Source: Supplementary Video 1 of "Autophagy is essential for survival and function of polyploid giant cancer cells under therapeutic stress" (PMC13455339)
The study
The authors treat human cancer cell lines (MDA-MB-231, triple-negative breast; HEY, ovarian) with paclitaxel to obtain polyploid giant cancer cells (PGCCs), which are enlarged and multinucleated, and test what autophagy does in them. The standard protocol for MDA-MB-231 is 500 nM paclitaxel for 16 to 18 h, then 7 days in normal medium.

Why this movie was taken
It accompanies fixed-cell staining for DNA breaks (TUNEL) in PGCCs with fragmented nuclei. The caption says multinucleated paclitaxel-induced MDA-MB-231 PGCCs are tracked for 6 hours. The view is a single greyscale panel that looks like transmitted light, with no visible fluorescent marker, clock or scale bar. Frame interval, scale and exact imaging mode are not given; many frames are repeats (about 69 distinct of 230).

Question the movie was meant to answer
How do multinucleated PGCCs behave over several hours, and do they look like living or dying cells?

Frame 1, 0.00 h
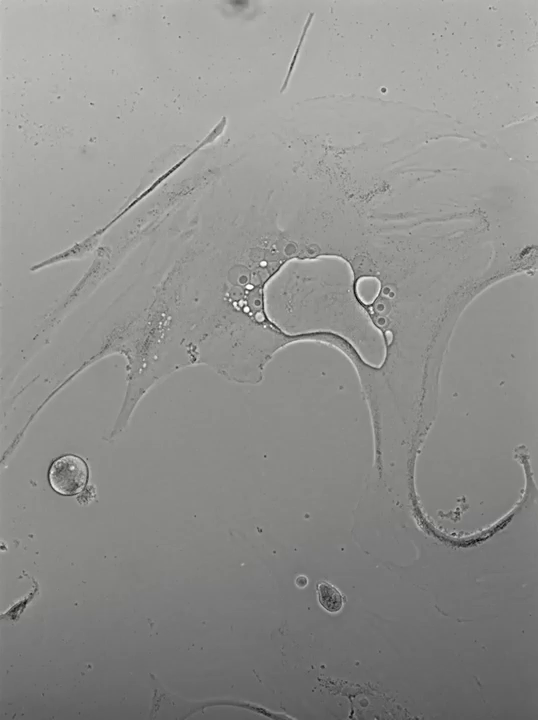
These are MDA-MB-231 breast cancer cells, probably about a week after paclitaxel if the standard protocol was used. The drug stabilises microtubules, so the spindle cannot segregate chromosomes properly. From other work, cells that leave mitosis in paclitaxel partition their genome into many small nuclei and often suffer DNA damage afterwards [PMC5717346], so a broken-up nucleus need not mean apoptosis. Autophagy is raised in giant cancer cells induced by chemotherapy, and blocking it reduced their progeny in ovarian lines [PMC9012005]. The movie asks whether cells with fragmented nuclei still behave as living cells.

The central giant cell looks alive: it is thinly spread, with concave edges stretched between anchored extensions and a lamella-like lobe on its lower margin, which implies adhesion and cytoskeletal tension. Near its middle, pale rounded compartments each holding a dark spot are probably small nuclei with nucleoli, clustered with refractile droplets or vacuoles. They border a huge smooth-walled space, which could be a giant vacuole or an opening through the cell; without a membrane or DNA marker I cannot decide. Neighbouring cell borders are faint, so the giant's full extent is uncertain.

Below it, a much smaller cell has rounded up, with granular contents and a clump of debris attached. It may be swollen and dying, but one frame cannot exclude detachment or mitotic rounding. Farther off, a granular oval body and a small sphere lie near a very flat granular cell that enters from the lower border.

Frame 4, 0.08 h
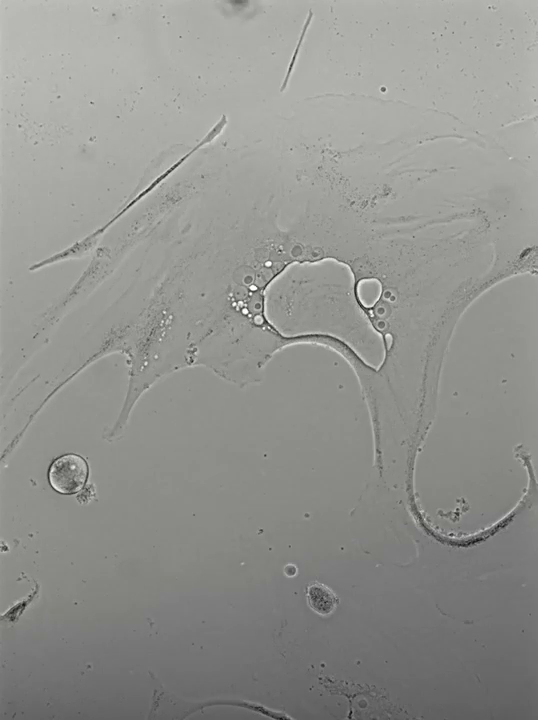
The giant cell is remodelling its edge while holding its overall spread, as expected of a living adherent cell. Its lower lobe changes outline: the blunt tip becomes ragged and the corner nearest the arched margin draws back, leaving small dark clumps there. This is probably local lamella retraction or ruffling driven by actin turnover, though one short interval shows no net direction. The arched edge and long tail stay anchored, so adhesions still bear tension.

The lower end of the huge space sharpens from rounded to pointed, so its boundary is deformable and probably pulled by the surrounding cytoplasm. A giant vacuole or a through-hole could both do this. The small compartments and droplets beside it shift slightly but stay clustered.

The small round cell stays in place and keeps its granule pattern, its outline now slightly less circular; its fate remains open. The granular oval body and the nearby sphere shift by different amounts, suggesting loosely attached or floating remnants rather than crawling cells.

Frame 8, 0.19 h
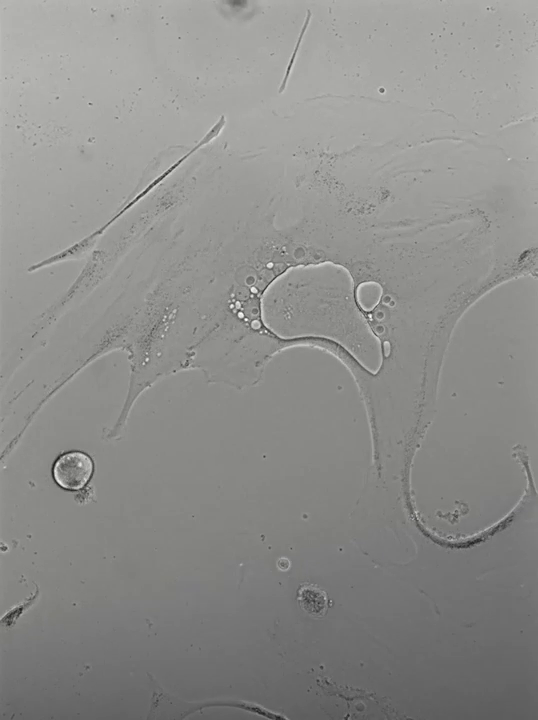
The small round cell is only loosely held to the dish. It shifts away from its debris clump, which stays nearly fixed relative to the surrounding specks, and its lower margin tapers toward the clump as though tethered there. So the clump is probably stuck to the dish and may anchor the cell, rather than being cargo it carries. The cell's granules redistribute inside an intact outline. That could be rolling, cortical contraction or internal motion, perhaps with a slight focus change, and it does not settle whether the cell is living or dying. There is no furrow and no obvious burst of blebbing.

The granular oval body and its neighbouring sphere shift to the same side by similar small amounts, with no visible leading lamella, as loosely held objects carried by the medium would.

The giant cell keeps its spread shape, anchored tail and huge smooth-walled space, with the nucleus-like compartments still clustered beside it. Over these few minutes it shows neither collapse nor rounding, so it maintains adhesion and tension.

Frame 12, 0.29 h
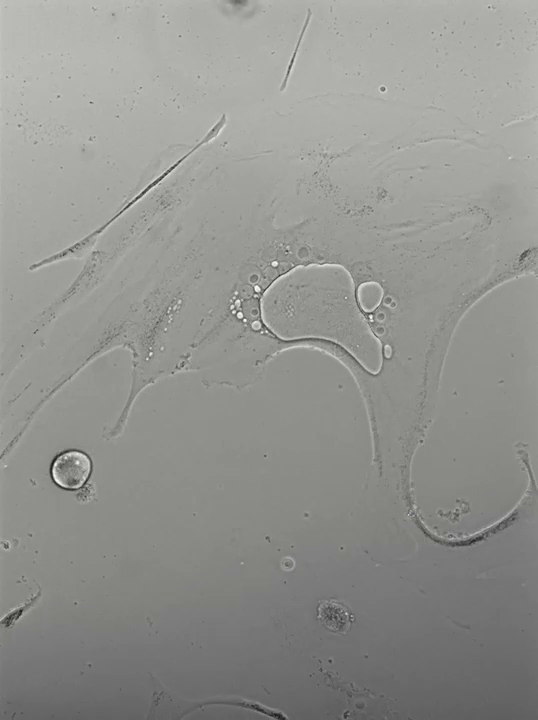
The granular oval body is almost certainly not crawling. It moves nearly its own width away from the giant cell while fixed specks on the dish barely move, and it keeps its granular texture and ragged rim without putting out a lamella. The small sphere shifts far less. This fits a loose cell remnant carried by the medium, probably from an earlier death, though no death is seen here.

The small round cell again edges away from its debris clump, yet its lower margin still tapers to meet it, which supports a tether. Its two bright inclusions and lower dark patch now travel with the cell in nearly the same arrangement. That favours the whole cell shifting over internal churning, and its smooth, intact outline shows neither lysis nor division.

The giant cell stays spread and anchored around its huge space. Droplets near its lower lobe shift slightly, perhaps by organelle transport or cytoplasmic flow, and the small oval compartment beside the space's tip looks rounder, a hint of local relaxation. Neither is proof of viability, but the cell shows no collapse.

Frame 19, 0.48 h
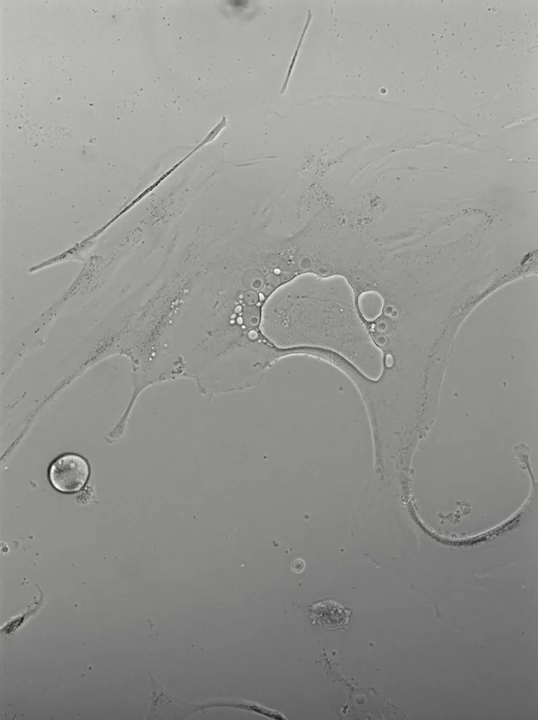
The giant cell is slowly reshaping the region around its huge space while keeping it intact. The upper wall, only scalloped before, folds into a notch by 0.37 h that is deeper now, next to a pale nucleus-like compartment. The smaller space beside it turns from rounded to more angular. Such local denting fits cortical tension or crowding organelles pressing on a soft boundary. Fine granules and faint streaks within the space resemble the nearby cytoplasm, which slightly favours a vacuole with thin cytoplasm over or under it, but debris seen through a hole remains possible. The compartments stay clustered and rounded, with no fresh fragmentation, and the tail remains anchored.

The small round cell probably rolls on its tether: its upper inclusions shift one way and its lower dark patch the other, while its outline stays smooth.

The granular oval body partly reverses its path and elongates, while the sphere moves independently of it. This still fits loosely held remnants, though the shape change could reflect tumbling.

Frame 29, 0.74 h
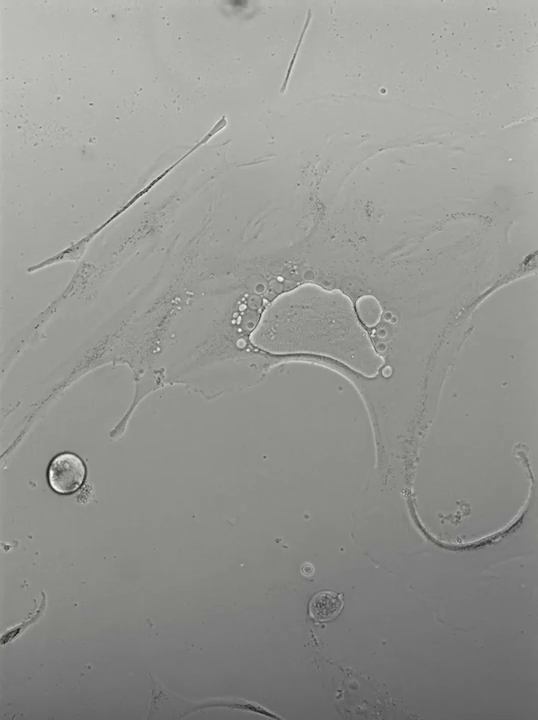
The giant cell is deforming its huge space as a soft, connected compartment. The upper wall sinks and its deep notch, still plain at 0.61 h, flattens to shallow scallops by 0.74 h, while the left corner pushes outward and the far tip turns blunt and slightly dented. The notch was therefore a reversible fold, probably from shifting cortical tension or cytoplasmic pressure. The nucleus-like compartments follow the wall without dispersing, and the thin bridge beneath stays intact. Granules within the space drift with its outline, which would be odd for debris stuck to the dish and further favours a vacuole, though floating particles remain possible. Above it, scattered granules gather into a narrower strand, perhaps through transport or cytoplasmic contraction.

The very flat cell at the lower border advances toward the granular oval body. Its granular tip now reaches the space just below that body, and more of its thin cytoplasm and rounded nuclear profile come into view, so this neighbour is spreading or migrating. The granular body itself rounds up and shows a clearer margin; it could be a small rounded cell or a membrane-bound fragment, and I was too confident in calling it a remnant.

The small round cell elongates slightly but remains intact beside its clump, without dividing.

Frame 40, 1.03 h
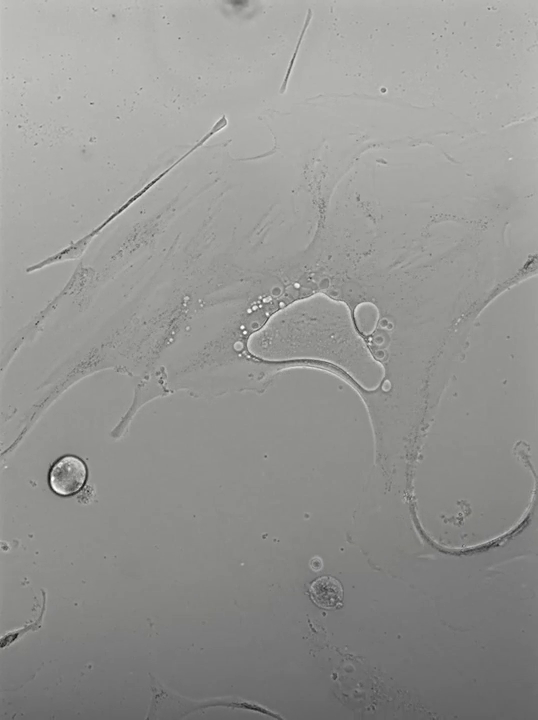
The giant cell keeps moving organelles around its huge space while the space changes shape. The bright droplets, bunched at the left corner at 0.74 h, spread step by step along the upper-left wall into a looser chain reaching toward the crest. Neighbouring nucleus-like compartments move less and keep smooth outlines. This ordered redistribution suggests cytoplasmic flow along the wall or motor-driven transport; without a marker I cannot tell lipid droplets from lysosomes or other vesicles.

The wall's crest sinks and sharpens to a peak, its left shoulder flattens, and the far tip extends, while the smaller space tapers at its base. Cytoskeletal tension is probably drawing both out, with no rupture or fusion.

Near the upper spindle-shaped cell, a thin concave edge becomes distinct, perhaps a retracting lamella. The lower arched margin holds, so the giant reshapes without rounding up.

The small round cell becomes more oval but stays intact beside its clump. The granular body turns irregular, then rounds again as it moves away from the tip of the advancing flat cell, whose rounded nuclear profile comes farther into view. Drifting fits the body best, since it still shows no lamella.

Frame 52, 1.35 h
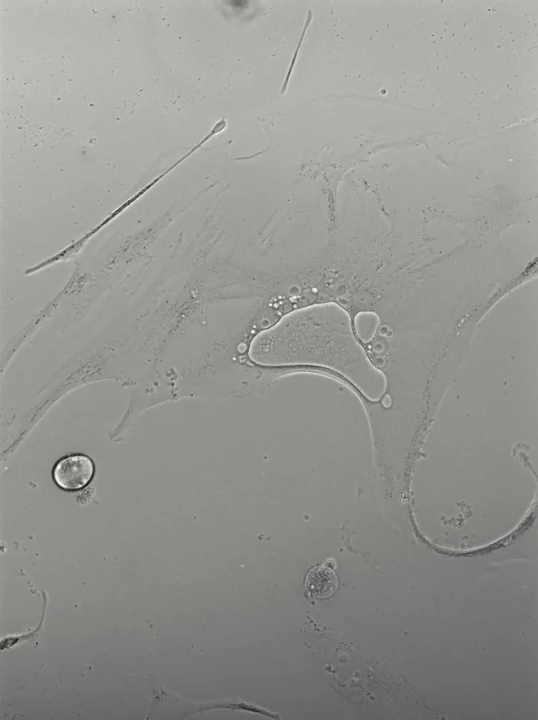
The giant cell starts to spread again from an anchored site on its lower margin. Its narrow extension keeps a fixed tip, but the stalk becomes broader and paler and the web at its base fills in, with a small ruffled lip at the foot from about 1.24 h. The dark clumps at the base come to lie farther behind the edge as cytoplasm extends past them. This fits local actin assembly from a surviving adhesion, rather than a margin being pulled off it.

The huge space moves slightly toward the arched margin: its peaked crest lowers and broadens, so its sharpening was temporary, and its far tip lengthens. Droplets and nucleus-like compartments continue toward the crest as an ordered cluster, so coordinated cytoplasmic flow probably contributes.

The small round cell turns its oval long axis and carries its bright inclusions around with it, strengthening the rolling interpretation. Its outline stays smooth.

The granular body and sphere, separate until 1.08 h, touch by 1.14 h and remain together. They may be sticking through their surfaces; no fusion or engulfment is visible.

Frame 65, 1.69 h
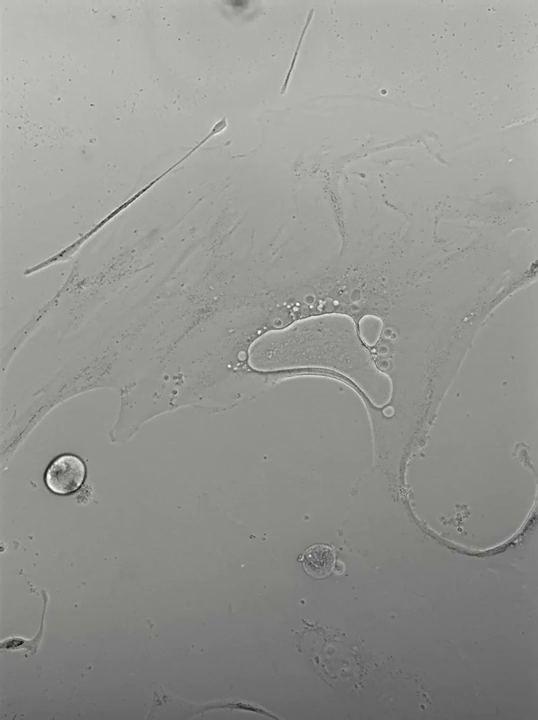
The giant cell protrudes along its lower margin, evidence of a living, actively regulated edge. From about 1.5 h, a thin curved lip becomes clear between the narrow extension and the huge space; it bulges outward by 1.64 h, and by 1.69 h the whole margin beside it has moved farther out, so the bulge blends into a broader front. Local actin assembly probably pushes this lamella out. The extension also keeps broadening over its fixed foot, so this adhesion is being kept and reinforced.

The huge space flattens along its crest while its far tip widens into a blunt lobe, perhaps as its contents shift under cytoskeletal pressure. The nucleus-like compartments and droplets follow its wall, still smooth and unfragmented.

The small round cell shifts and turns mainly before 1.40 h, then nearly stops, as a tethered cell settling into a new position might. It remains intact and undivided.

The granular body drifts toward the giant, while its sphere swings around its side without separating. This favours surface adhesion and tumbling, with no engulfment visible.

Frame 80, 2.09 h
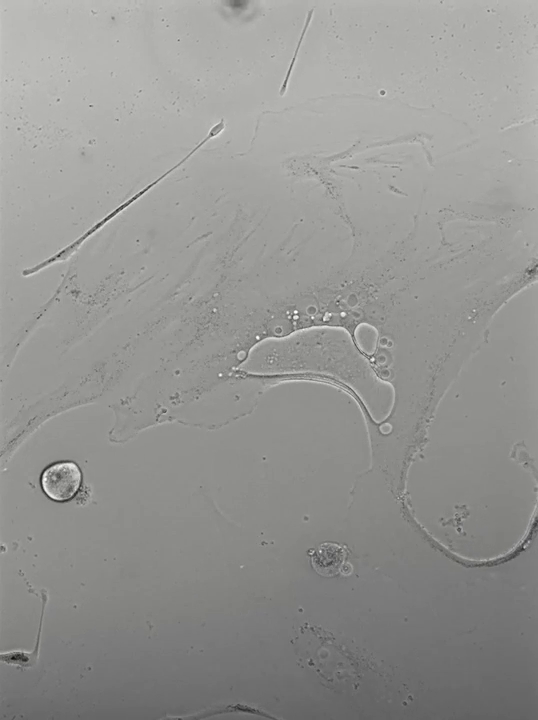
The giant cell keeps advancing its lower edge. The lip beside the narrow extension spreads outward from the start of the interval and slows toward 2.09 h, while its far end widens along the arched margin from about 1.9 h. The neighbouring concave margin flattens toward the round cell, so the extension becomes part of a broader lobe. Sustained lamella growth from attached sites probably needs actin assembly and new adhesion, behaviour unlike a dying cell's collapse.

The huge space shifts toward the arched margin, its far tip lengthens with the small oval compartment still beside it, and its left corner sharpens from rounded to pointed between 2.01 and 2.09 h. This suggests increasing tension along its length. Its wall stays unbroken, and the nucleus-like compartments remain smooth. Faint lines below the arch could be a very thin lamella or membrane left on the dish, so the arch may not be the cell's true limit.

The small round cell shifts mainly by 1.82 h, then becomes more angular; this challenges my idea that it had settled. It remains undivided. The granular body and its sphere stay joined.

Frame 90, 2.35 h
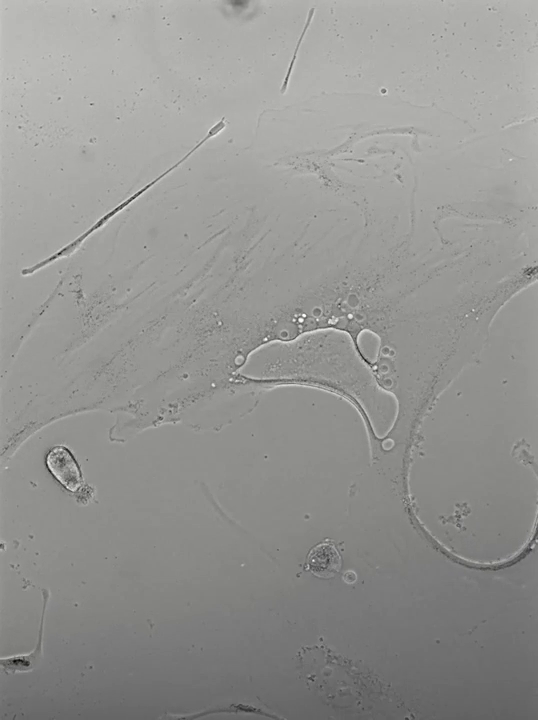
The small round cell has lost its near-circular shape, and the change is abrupt. It is broad and angular until 2.22 h, clearly elongated at 2.27 h and narrower by 2.35 h, with its tapered end on the debris clump. Its dark patches keep their relative order along the long axis, so rolling alone no longer explains its behaviour. Cortical actomyosin contraction pulling against the tethered end is likely; shrinkage is possible, since its outline covers about an eighth less area, but a change in height could do that too. Without a furrow, lysis or lamella, this is not evidence of division, frank death or spreading.

The giant cell's lower lip becomes fainter and more broken while its flared foot holds, so its advance has stalled. The huge space's far tip lengthens again, its wall intact. Above it, the granular strand thins and its lower end draws away from the giant's nuclear region. This strand could belong to a separate, very thin cell lying over or beside the giant, so not every fold there need be the giant's own.

The sphere appears to separate from the granular body by 2.35 h, so their contact was reversible adhesion rather than fusion.

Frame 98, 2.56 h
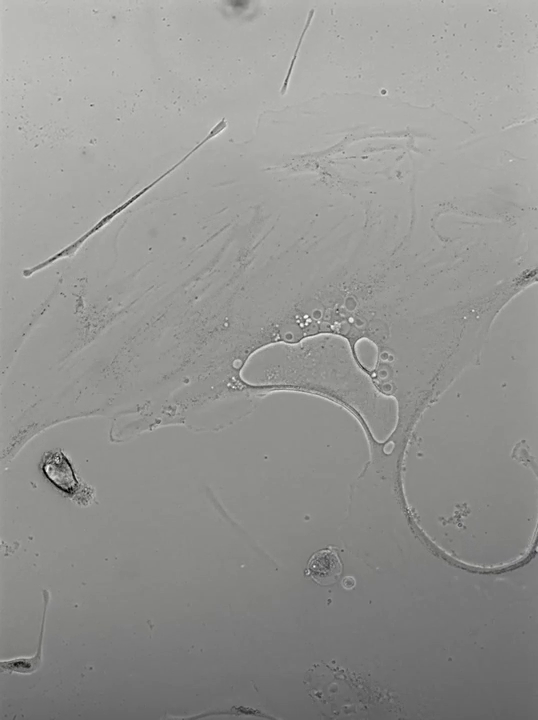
The small tethered cell now looks as if it is dying. It keeps its elongated outline until 2.43 h, shortens by 2.46 h, then changes abruptly by 2.56 h: its free end breaks into bubble-like blebs, its sides become dense and its granules are no longer in recognisable order. Actomyosin contraction squeezing out weakened cortex probably drives this. Shrinkage followed by blebbing fits apoptosis, although blebs alone can be reversible and no death marker is present. The contraction noted earlier may have been its prelude.

The giant cell does not follow. It stays spread and holds its lower lip where the advance stalled; the rim looks smoother from 2.46 h but gains little ground. On the far side, its rounded concave margin draws in toward the tip of the huge space, narrowing the cytoplasm between them, probably under tension. The space's pointed left corner rounds off from 2.46 h, perhaps as local tension relaxes there; the nearby nucleus-like compartments stay smooth.

The granular body and sphere separate clearly at 2.46 h and then draw closer, confirming that they had not fused.

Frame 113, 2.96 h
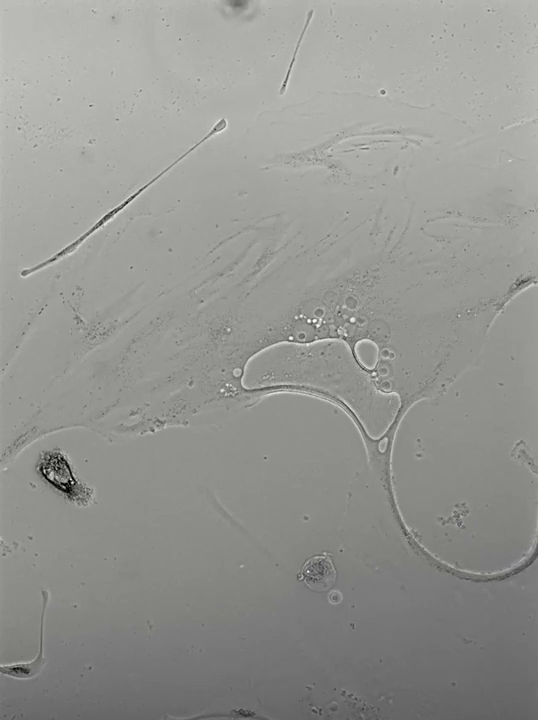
The giant cell now withdraws its lower lamella while keeping the rest of its body spread. The lip, still full at 2.64 h, shrinks from 2.70 h and leaves a ragged, clump-bearing edge by 2.96 h, though a faint point still marks the flared foot. Actomyosin pull has probably outrun actin assembly here. Such protrude-and-withdraw cycles suit a living edge. Meanwhile the rounded concave margin on the far side retracts toward the huge space. Near the tip it moves mostly by 2.85 h, its rim turning smooth and leaving specks on the dish, and from about 2.6 h the long tail below also starts to bow. This suggests released adhesions and continued tension. The nucleus-like compartments stay smooth.

Above, the granular strand has shortened into a slender body with two tapering ends, now well clear of the giant's nuclear region. This fits a separate, very thin cell more than a fold of the giant.

The tethered small cell does not recover: its free-end blebs give way to a coarse, fuzzy rim and its interior becomes clumped. This strengthens the reading of death, probably apoptosis, though no separated fragments or lysis are visible.

The granular body and sphere swing around each other without fusing.

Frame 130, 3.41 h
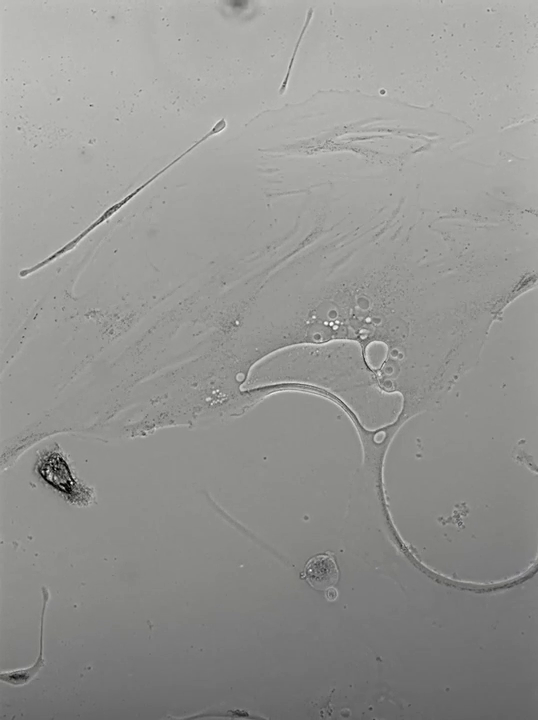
The giant cell redistributes tension while staying anchored. The huge space's far tip blunts by 3.12 h and pulls back with its small oval companion, while its opposite corner sharpens again by about 3.17 h; both changes are reversals, so this compartment keeps adapting to local forces. On the far side, the long tail bows outward and enlarges the gap around fixed debris, probably as it slides or stretches between anchored ends.

Droplets and nucleus-like compartments move farther along the crest, but the droplet group at the sharpened corner moves away toward the lower lobe. One bulk flow, as I suggested earlier, cannot explain both; local transport or cortical pulling probably contributes. From 3.33 h, jagged folds appear in the thin upper cytoplasm beneath a clearer scalloped edge, perhaps from lamellar contraction. The nucleus-like compartments stay smooth.

The tethered small cell remains dense and clumped, with fine spikes at its free end, showing no recovery or lysis. The granular body barely moves.

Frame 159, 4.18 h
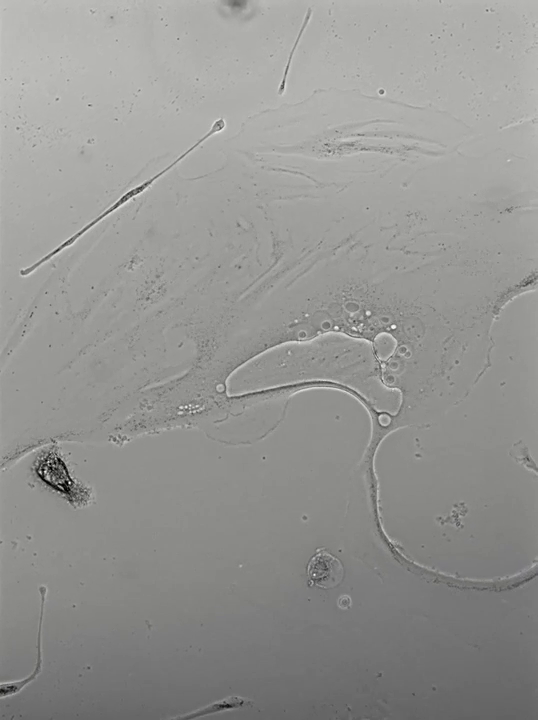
The giant cell starts another protrusive cycle at the lower margin it had withdrawn. A small lip appears at 3.81 h, then a very thin, rounded lamella spreads from it by 3.91 h and fills out through 4.18 h, probably driven by new actin assembly. Such repeated regrowth argues against a dying cell. Meanwhile the huge space stretches toward that side and its corner blunts, the droplets beside it pack into a compact row, and the nucleus-like compartments remain smooth.

The giant's edge also reaches the spiky end of the shrunken small cell, which stays dense and clumped. They touch, but no engulfment is visible.

A faint streak that touches the granular body shortens from its far end from about 3.9 h, curls into a dark bead near the body at about 4.0 h and is gone by 4.18 h, while the sphere separates again. It recoils like an elastic strand, but it first appeared away from the body, so a loose fibre that caught on it is as likely as a process of its own. It does not show that the body is alive. The flat cell at the lower border, which had slipped almost out of view, begins to return.

The upper spindle cell's body slides along its axis between fixed ends, opposite to its earlier drift, consistent with cytoskeletal translocation.

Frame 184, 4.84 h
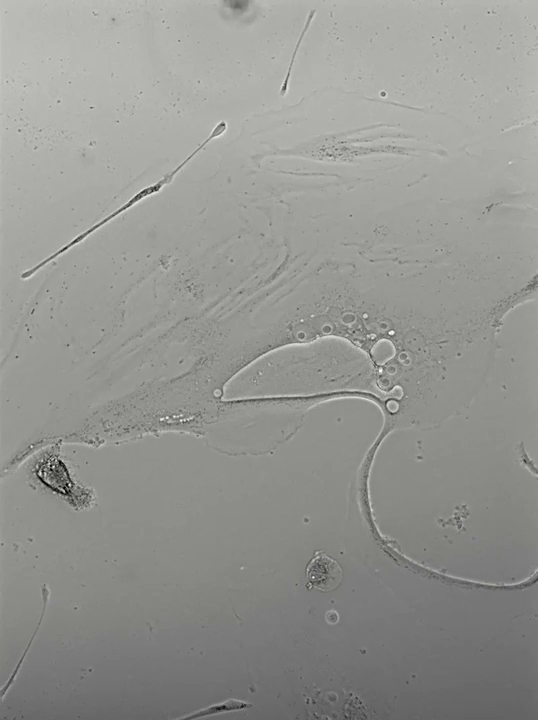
The giant cell is still actively remodelling its edge and internal tension. The rounded lamella advances and widens along the lower margin through 4.84 h. The droplet row and edge clumps shift toward the dead-looking cell, so local cytoplasmic flow or cortical pulling probably accompanies this growth. The huge space bulges at its crest as its lower wall straightens and its far lobe narrows to a small knob on a shrinking neck, which suggests contents squeezed out of the tip. Bright particles inside it scatter and rearrange, so they are mobile, but this does not separate a vacuole from a hole. Parallel folds multiply in the thin cytoplasm above, probably along contractile bundles, and the long tail bows outward. The nucleus-like compartments stay smooth.

The shrunken cell keeps its spikes and its contact with the giant, but its dark interior pales steadily from about 4.2 h while the rest of the field stays equally sharp. This probably reflects loss of contents or leakiness after death; it is not recovery, and no engulfment is visible.

The spindle cell's body keeps sliding along its process. Another cell's bent process pulls straight from 4.49 h as its body leaves view, consistent with migration drawing out a trailing tail. At the lower border, the flat granular cell seen earlier moves back into view with its rounded nuclear profile, so this is a returning neighbour that moves back and forth.

